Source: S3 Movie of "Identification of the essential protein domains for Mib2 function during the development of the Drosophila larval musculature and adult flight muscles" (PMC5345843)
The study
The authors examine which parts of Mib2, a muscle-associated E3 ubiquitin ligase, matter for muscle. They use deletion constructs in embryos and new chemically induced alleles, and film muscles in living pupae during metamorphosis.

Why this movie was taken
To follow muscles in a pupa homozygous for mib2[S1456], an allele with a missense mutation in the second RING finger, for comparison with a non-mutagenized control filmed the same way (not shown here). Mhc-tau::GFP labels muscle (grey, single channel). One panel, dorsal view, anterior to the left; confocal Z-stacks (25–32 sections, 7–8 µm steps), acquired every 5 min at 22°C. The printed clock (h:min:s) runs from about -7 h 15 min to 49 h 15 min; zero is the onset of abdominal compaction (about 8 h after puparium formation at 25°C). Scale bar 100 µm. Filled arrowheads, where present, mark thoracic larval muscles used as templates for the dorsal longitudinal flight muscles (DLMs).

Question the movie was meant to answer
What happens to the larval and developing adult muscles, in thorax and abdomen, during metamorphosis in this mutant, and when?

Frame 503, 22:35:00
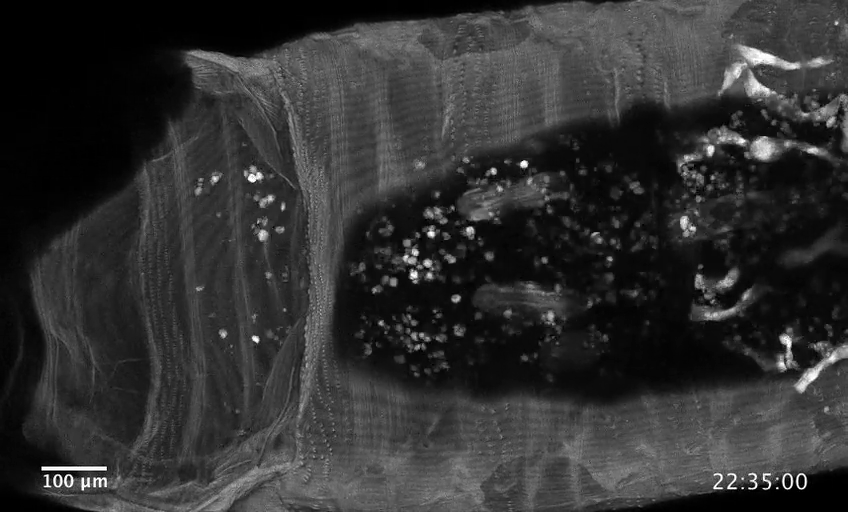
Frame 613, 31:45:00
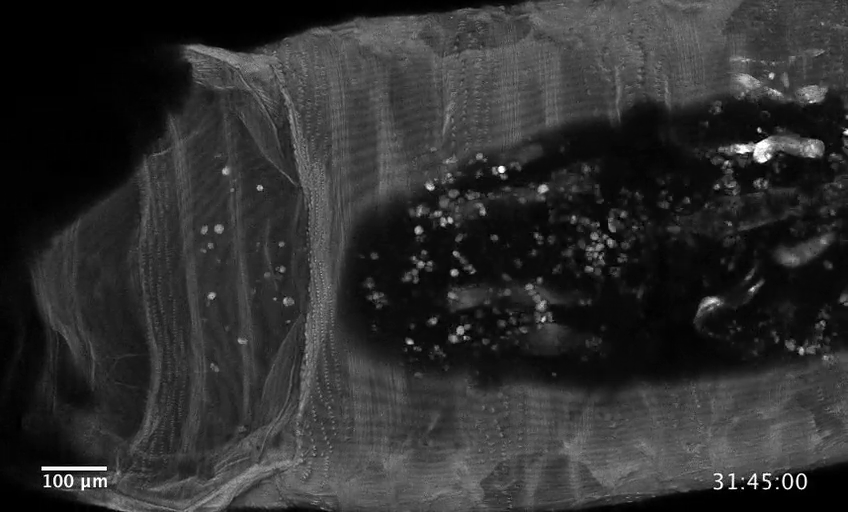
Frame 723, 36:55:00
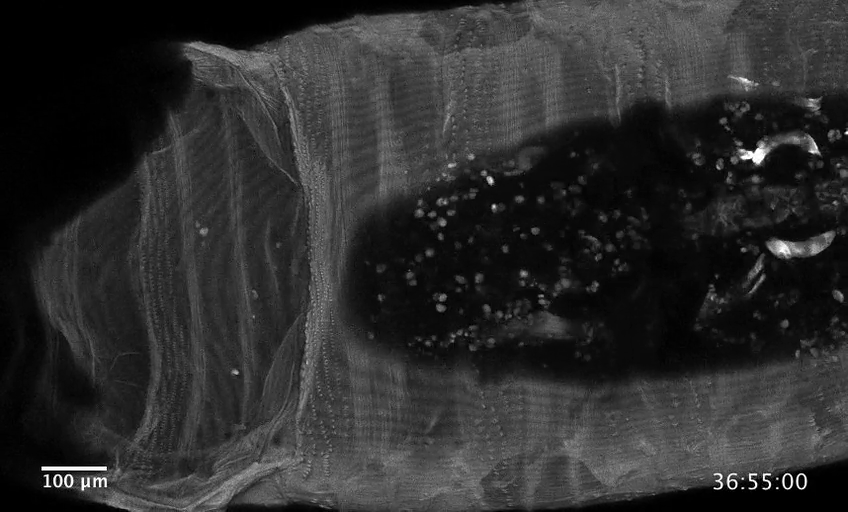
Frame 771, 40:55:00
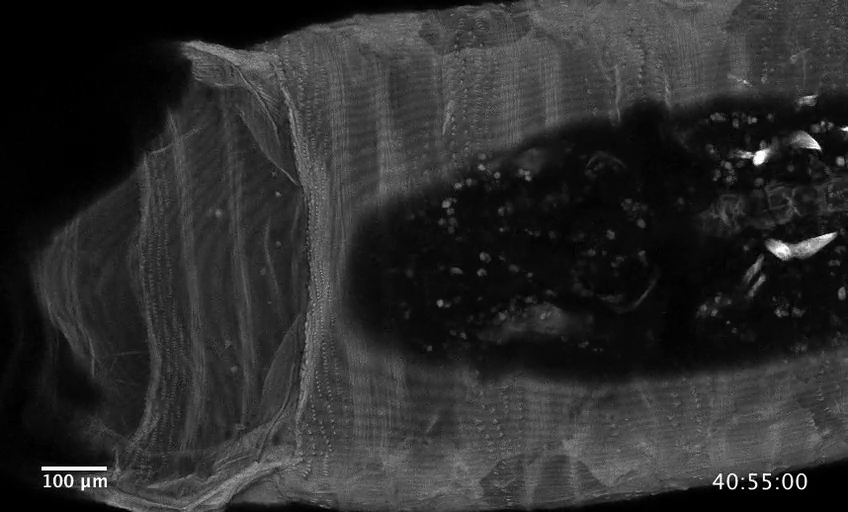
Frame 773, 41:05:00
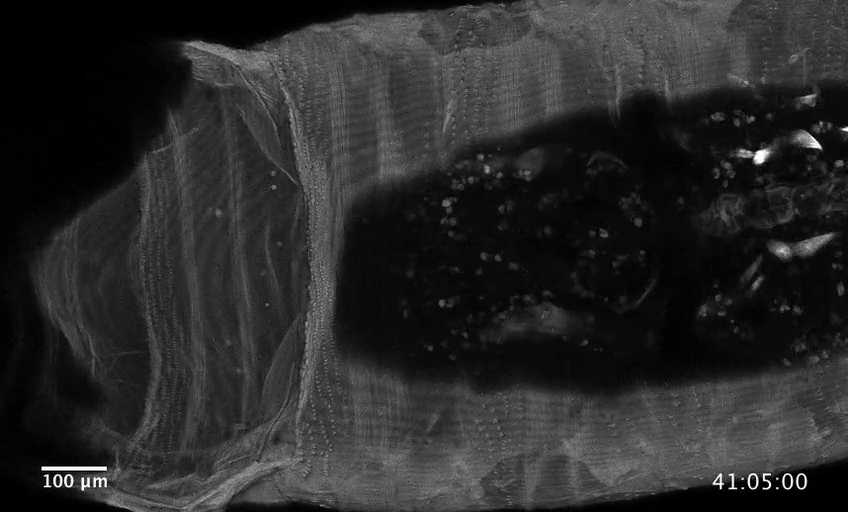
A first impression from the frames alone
DLMs are lost quickly, by rounding up, and at different times on the two sides. One DLM group is still a long spindle at about 30:25 and is gone by about 31:15. The opposite group is still elongated at 31:45, then becomes a rounded mass by about 32:25-33:25. Both survived as organised muscle for more than 30 h and fail just as they re-extend. The marked asterisks confirm the absence, so the loss itself is known to the authors. The added points are the left-right offset and the gathering into lumps, which look more like independent mechanical failures (tendon detachment or rupture) than a systemic hormonal death programme. That mechanism is inference: no attachment marker is present.

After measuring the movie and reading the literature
Mutant flight muscles can collapse abruptly, sides unsynchronised
In pupae with weak mib2 mutations, 4 of the 5 developing flight-muscle groups that could be followed stayed long for many hours and then shrank within about 20-60 minutes to a lump at one end, and in both pupae where both sides could be followed the two sides failed about 50 minutes to 2 hours apart; why they fail was not tested.

What cannot be settled comes first. These movies carry no marker for tendons, adhesion or cell death, so whether the muscles detach and then die, or die and then shrink, is untested. Frames were kept every 10 min.

Flight muscles of the fly are built on a few larval muscles that survive metamorphosis. In pupae with weak mib2 alleles they are kept at first and later lost. In the mib2[S1456] movie both dorsal longitudinal groups are long spindles past 30 h, their front edges advancing by about 38 and 54 um. The upper group is still a spindle at 30:45; at 31:05 only a knob about 35 um long is left at its front end. The lower group forms a front knob by 31:55, then a ring, and fades by about 33:45. Front-end signal doubles on the lower side but not on the upper, and summed signal falls in both, so this is not a simple recoil. A vague mass reappears on the upper side, so some label outlasts the fibre. Bleaching and repeated frames do not explain the loss.

In the mib2[S1259] movie the near group goes from straight to a ball at its rear between 14:20 and 15:00. The far group retracts to its front one and a half to two hours later. The trans-heterozygote does not repeat this: its near group shortens slowly and its far side cannot be scored. In all, 4 of 5 scorable groups collapsed fast to one end, three to the front and one to the rear, and 2 of 2 pupae with both sides visible showed an offset. Both controls keep their muscles.

Mechanical failure is the leading reading, only narrowly. Flight-muscle tension builds from 18 to 22 h and is still high at 30 h after pupariation; the converted failure times are about 19 and 32 h. The first reader's argument from asynchrony fails: with Cp1 silenced, abdominal muscles of one pupa die almost 20 h apart. In mib2 null embryos apoptosis and detachment go together. Failure during re-extension holds for S3 only.

The source paper already reports that nascent muscles round up and disappear, gives the time windows, and suggests weak attachments; its Fig 7 shows three time points. Rounding after loss of attachment is known for abdominal muscles lacking AMPK. What I did not find in print is the abruptness, the left-right offset and the retained end in mib2 flight muscles: a small addition from two animals and four groups.

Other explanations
1. Intrinsic muscle cell death with rounding as a consequence (about 38%). For: mib2 null embryonic muscles undergo apoptosis and progressively detach, attachment defects in amorphs are presumed secondary, signal is lost during collapse, and the S3 lower lump turns into a ring and dissolves. Against: anterior signal gain in S3 lower. The left-right offset does not count against it: after Cp1 silencing, muscles of one pupa died almost 20 h apart and one survived.

2. Over-contraction tearing a normal attachment (about 6%). For: sudden shortening. Against: the S3 groups were elongating. Untested.

3. Phagocyte attack or debris pile-up (about 4%). For: bright bodies lie beside the fibres. Against: such bodies surround intact DLMs for hours in mutants and control.

4. Focus, depth, bleaching or display artefact (about 2%). Against: flat background, persisting DVM, two movies, control clean. Local depth change is not fully excluded.

5. A synchronous systemic trigger acting alone: unlikely, since sides differ by 50 min to 2 h in 2 of 2 pupae; a systemic permissive signal with local variation remains possible.

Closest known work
PMC5345843 (source, opened): nearest. Rounding, disappearance, stage windows and possible attachment defect are all there. Left over: abruptness, left-right offset, retained end.

PMC4855724 (opened by search terms): AMPK-alpha silencing makes persistent abdominal muscles round up, brighten in tau-GFP and float, read as loss of attachment; Cp1 silencing gives death almost 20 h apart between muscles of one pupa, one surviving. Same reporter and kind of asynchrony; different muscle and genes.

PMC6453563 (opened by search terms): flight-muscle tension builds from 18 to 22 h and stays high at 30 h APF; Talin knockdown ruptures attachments in adults. Same muscle; failure there is adult, not pupal.

PMC12045603 (abstract only): form3 larval muscles retract and round as tendon cells stretch.

PMC4095857 (abstract only): perdido/kon-tiki RNAi detaches adult abdominal muscles.

Earlier mib2 papers and stripe flight-muscle papers cited by the source did not come up in my searches and were not read, so absence from print is not established.

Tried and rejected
- Automatic longest-run length: too noisy because debris crosses the fibre. Replaced by opened, time-filtered kymographs and zone means.
- Kymograph control: S1 upper was continuous and uncollapsed; S1 lower was confused by axis and DVM and was not used; S2 was judged by eye only.
- Bleaching, repeated frames, clock errors: checked and rejected.
- 'Offset argues against programmed death': rejected, asynchronous death is published.
- 'Fails just as DLMs re-extend' as a general rule: rejected, true for S3 only; S4 fails at about 15-17 h.
- 'Signal gathers before it fades' as a general rule: rejected, measured in S3 lower only and not in S3 upper.
- S5 as a replicate: rejected.
- Collapse speed: not claimed at 10 min spacing.

